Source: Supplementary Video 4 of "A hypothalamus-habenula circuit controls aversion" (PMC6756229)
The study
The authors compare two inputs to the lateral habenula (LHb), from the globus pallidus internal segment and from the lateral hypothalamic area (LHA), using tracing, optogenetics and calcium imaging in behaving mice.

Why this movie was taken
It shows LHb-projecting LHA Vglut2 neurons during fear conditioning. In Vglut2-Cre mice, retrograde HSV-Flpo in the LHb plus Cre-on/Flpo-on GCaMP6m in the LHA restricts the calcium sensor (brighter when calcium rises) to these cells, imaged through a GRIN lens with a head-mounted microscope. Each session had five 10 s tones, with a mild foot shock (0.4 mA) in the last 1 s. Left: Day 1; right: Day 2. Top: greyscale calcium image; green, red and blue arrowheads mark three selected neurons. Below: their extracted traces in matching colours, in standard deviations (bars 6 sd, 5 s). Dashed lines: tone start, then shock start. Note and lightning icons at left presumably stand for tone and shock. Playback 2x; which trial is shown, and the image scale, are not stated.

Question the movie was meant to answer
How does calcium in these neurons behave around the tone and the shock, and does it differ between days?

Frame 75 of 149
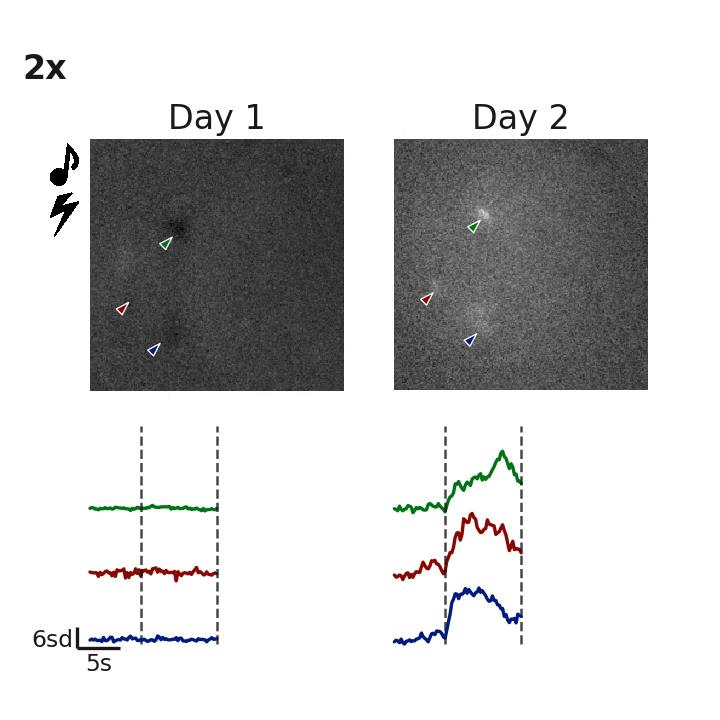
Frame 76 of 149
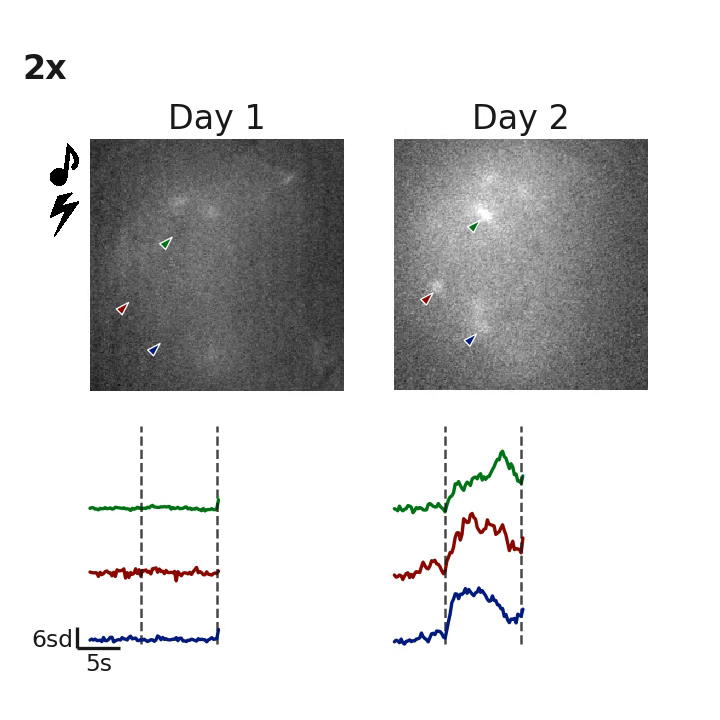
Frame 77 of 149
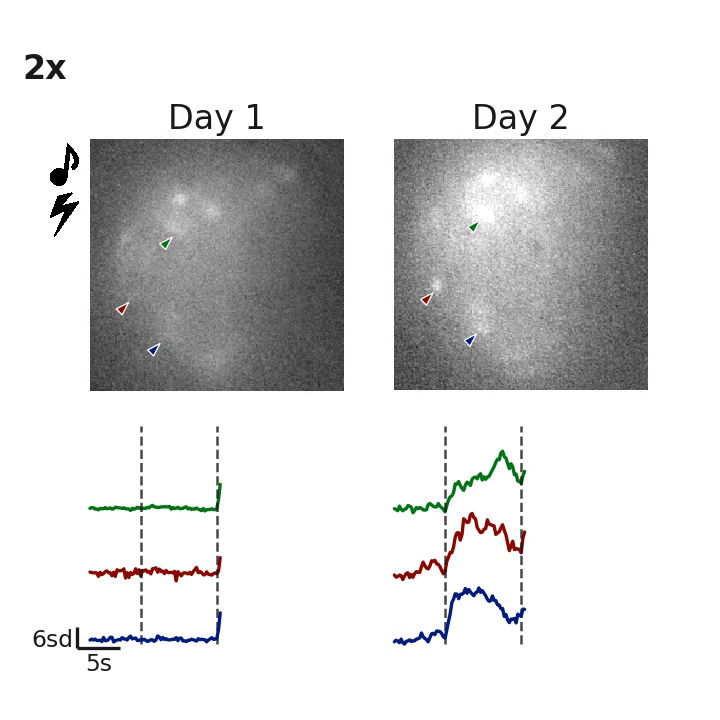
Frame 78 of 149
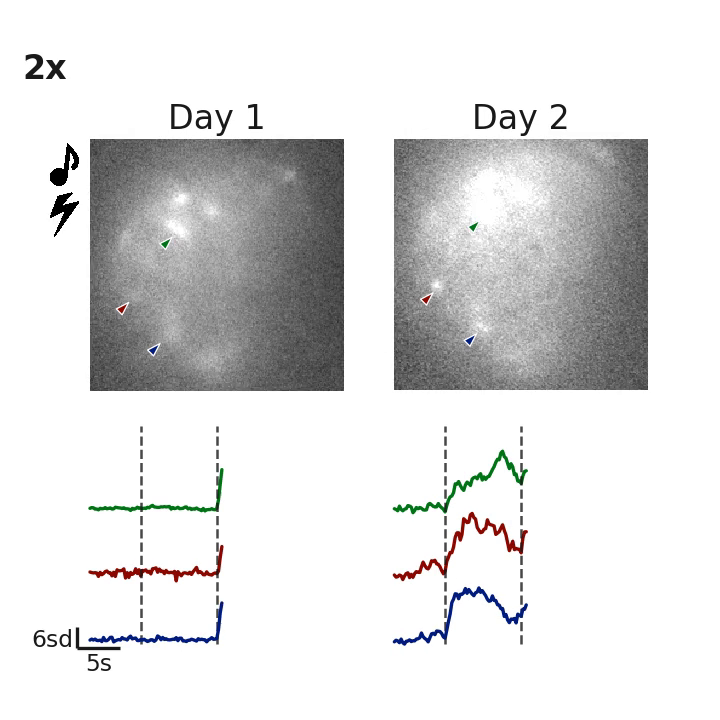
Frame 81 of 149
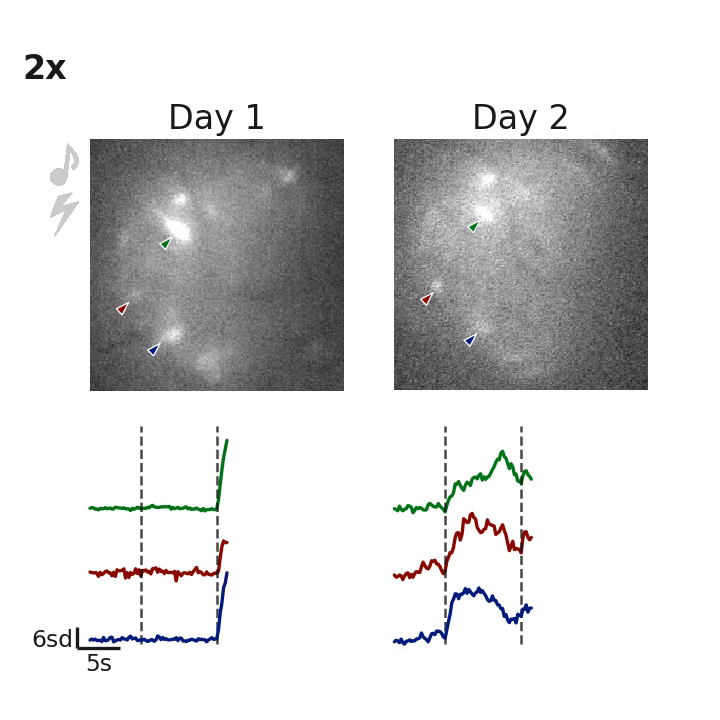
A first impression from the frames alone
The shock response becomes brief on Day 2, with the long aftereffect lost as well as the rise reduced. On Day 1 the shock drives rises that continue past its offset, and the top cell stays raised for about 14 s. On Day 2 the added rise peaks during the shock. The marked cells are at or below their pre-shock level by about 0.7 s after offset, apart from a later weak burst in the top cell. Duration and direction of change do not depend on sd scaling, so they compare days better than amplitude. Inference: a predicted shock may evoke less additional drive, like a prediction-error signal, or adaptation after a long cue response may limit it.

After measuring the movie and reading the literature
One cell's long shock afterglow vanishes next day
In brain cells that signal unpleasant events, 1 of 3 marked cells (1 of 8 matched cells) stays strongly lit for at least 15 seconds after a Day 1 shock but not after a Day 2 shock; the other two marked cells do not clearly shorten, and the paper's own supplementary figure already plots this.

The test that would decide the cause, unsignalled shocks on Day 2, cannot be run from this movie, and the other Day 2 trials are not shown cell by cell. What follows is one trial per day in one mouse.

The timing is broadly as the reader described. On Day 1 the green cell climbs to about 25 sd, peaks after the shock ends, and is still at 14 sd 8-11 s later. On Day 2 all three marked cells peak during the shock, and about 0.8 s after it ends two are below and one is about at its pre-shock level.

'The long aftereffect is lost' fits 1 of 3 marked cells. Red is already brief on Day 1 and keeps more of its peak one second later on Day 2. Blue is mixed: it holds more at one second but less from two, and its small tail matches a scaled Day 1 response. I then measured all 8 cells the authors aligned. One, the green cell, has a strong Day 1 tail that is gone on Day 2. Three others (5, 6, 7) have weak late signal that is larger on Day 1, a few times the noise; three do not change and one goes the other way.

The measure also misleads. On Day 2 the shock lands on a tone response of 6-9.5 sd, and tone and shock end together. Falling below the pre-shock level is what an ending tone response would give.

Green's afterglow is longer than stated. The printed trace halves at 12 s while its pixels barely change. The paper subtracts a 10th-percentile baseline in a plus or minus 15 s window. Applied to the pixels, that filter gives a step at 12.0-12.2 s; other settings put it elsewhere. The step is very probably processing.

The source paper already shows the main pattern. Suppl. Fig. S8E plots these cells on both days, including green's lost tail. Fig. 5F-G shows a tail in trial 1 and brief responses in trials 5, 6 and 10. The text reports the falling shock peak, not its duration. Because population means shorten within Day 1, 'Day 2' is probably not the dividing line; for green itself this is untested. The other movie agrees in 2 of 3 cells, with the same confound.

Prediction error and habituation stay unseparated. In the habenula itself, footshock responses were largely unchanged after cue learning (PMC5469615), a caution since it is the target, not this input. Verdict: partly confirmed, plotted in the source paper, low interest.

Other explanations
1. Prediction-error-like suppression. For: over 10 trials the mean shock peak of 14 cells falls while tone response and freezing rise (Fig. 5E). Against: no unsignalled control; in LHb itself footshock responses stay largely unchanged after cue learning (PMC5469615). About 35% as main cause of the reduced response. Untested.

2. Habituation to repeated shocks. For: decline already within Day 1. Against: nothing here separates it. About 40%. Untested.

3. Adaptation or sensor nonlinearity after a long tone response. For: 3 of 3 marked cells are already raised. Against: unmarked cell 2 keeps a strong Day 2 shock response with similar time course (52 and 27 grey levels at 2-3 and 3-5 s on Day 1, 38 and 17 on Day 2). But cell 2's own tone rise has mostly faded by the shock (13 grey levels), so this is weak evidence. About 15%.

4. Focus, registration or baseline difference. For: noisier Day 2 field, shape change. Against: the S8E positions fall on the movie's spots with one offset per day for cells 1, 2, 4 and 6; the green spot is clear during the Day 2 tone. About 10% for green.

5. Trace processing. A 30 s rolling 10th-percentile baseline applied to the pixels puts a step at 12.0-12.2 s, with other windows or percentiles giving about 8-9 or 14 s; the after/before ratio is 0.22-0.70 for slow tails, and the printed trace has 0.47. Against: no step forms if the tail fades quickly, and pixels after 15 s are not available. About 90% as cause of the 12 s step, under 5% as cause of the day difference.

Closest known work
Nearest: PMC6756229 (source, opened). Same cells, same days; amplitude fall reported, lost tail plotted in S8E and Fig. 5F-G. Left as new: only the measurement that green's tail outlasts the movie and that the printed 12 s drop is probably a baseline-filter step, a technical point.

PMC5469615 (opened): LHb Vglut2 photometry, tone-footshock. Same: cue response within 5-10 trials, falling at cue offset. Differs: footshock response largely unchanged; authors argue LHb may not encode aversion prediction error.

PMC5606847 (opened, passages): LH input drives foot-shock excitation of LHb. No cross-learning duration result found there.

PMC11041652 (opened, passages): LHb single cells in cue-punishment learning. No matching duration result found there.

PMC12685013 (opened, passages): accumbens dopamine responses to footshock habituate; novelty raises baseline for up to about 20 s. Different signal and region.

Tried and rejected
- That shortening is general: strong tail lost in 1 of 3 marked and 1 of 8 aligned cells; weak late signal larger on Day 1 in 3 more (5, 6, 7); no such change in 2, 3, 4; cell 8 opposite.
- 'Return to pre-shock level' as a duration measure: rejected, the Day 2 reference is a tone response ending with the shock.
- Green tail as display saturation: rejected for 8 s onward; the peak itself is clipped.
- The 12 s drop as a real calcium fall: rejected on pixels and by filter simulation with 10, 15 and 20 s half-windows.
- Day 2 as a scaled Day 1 response plus tone pedestal: imperfect for red and blue, poor for green; green's Day 2 signal at 3-5 s (4.4 sd) exceeds the scaled prediction (1.5 sd), so relative to its tiny net rise it is not truncated.
- First pixel measure of cell 2: its surround could include green, so it was redone with neighbours masked.
- Pixel ratios for weak cells depend on the surround; used only as a count.

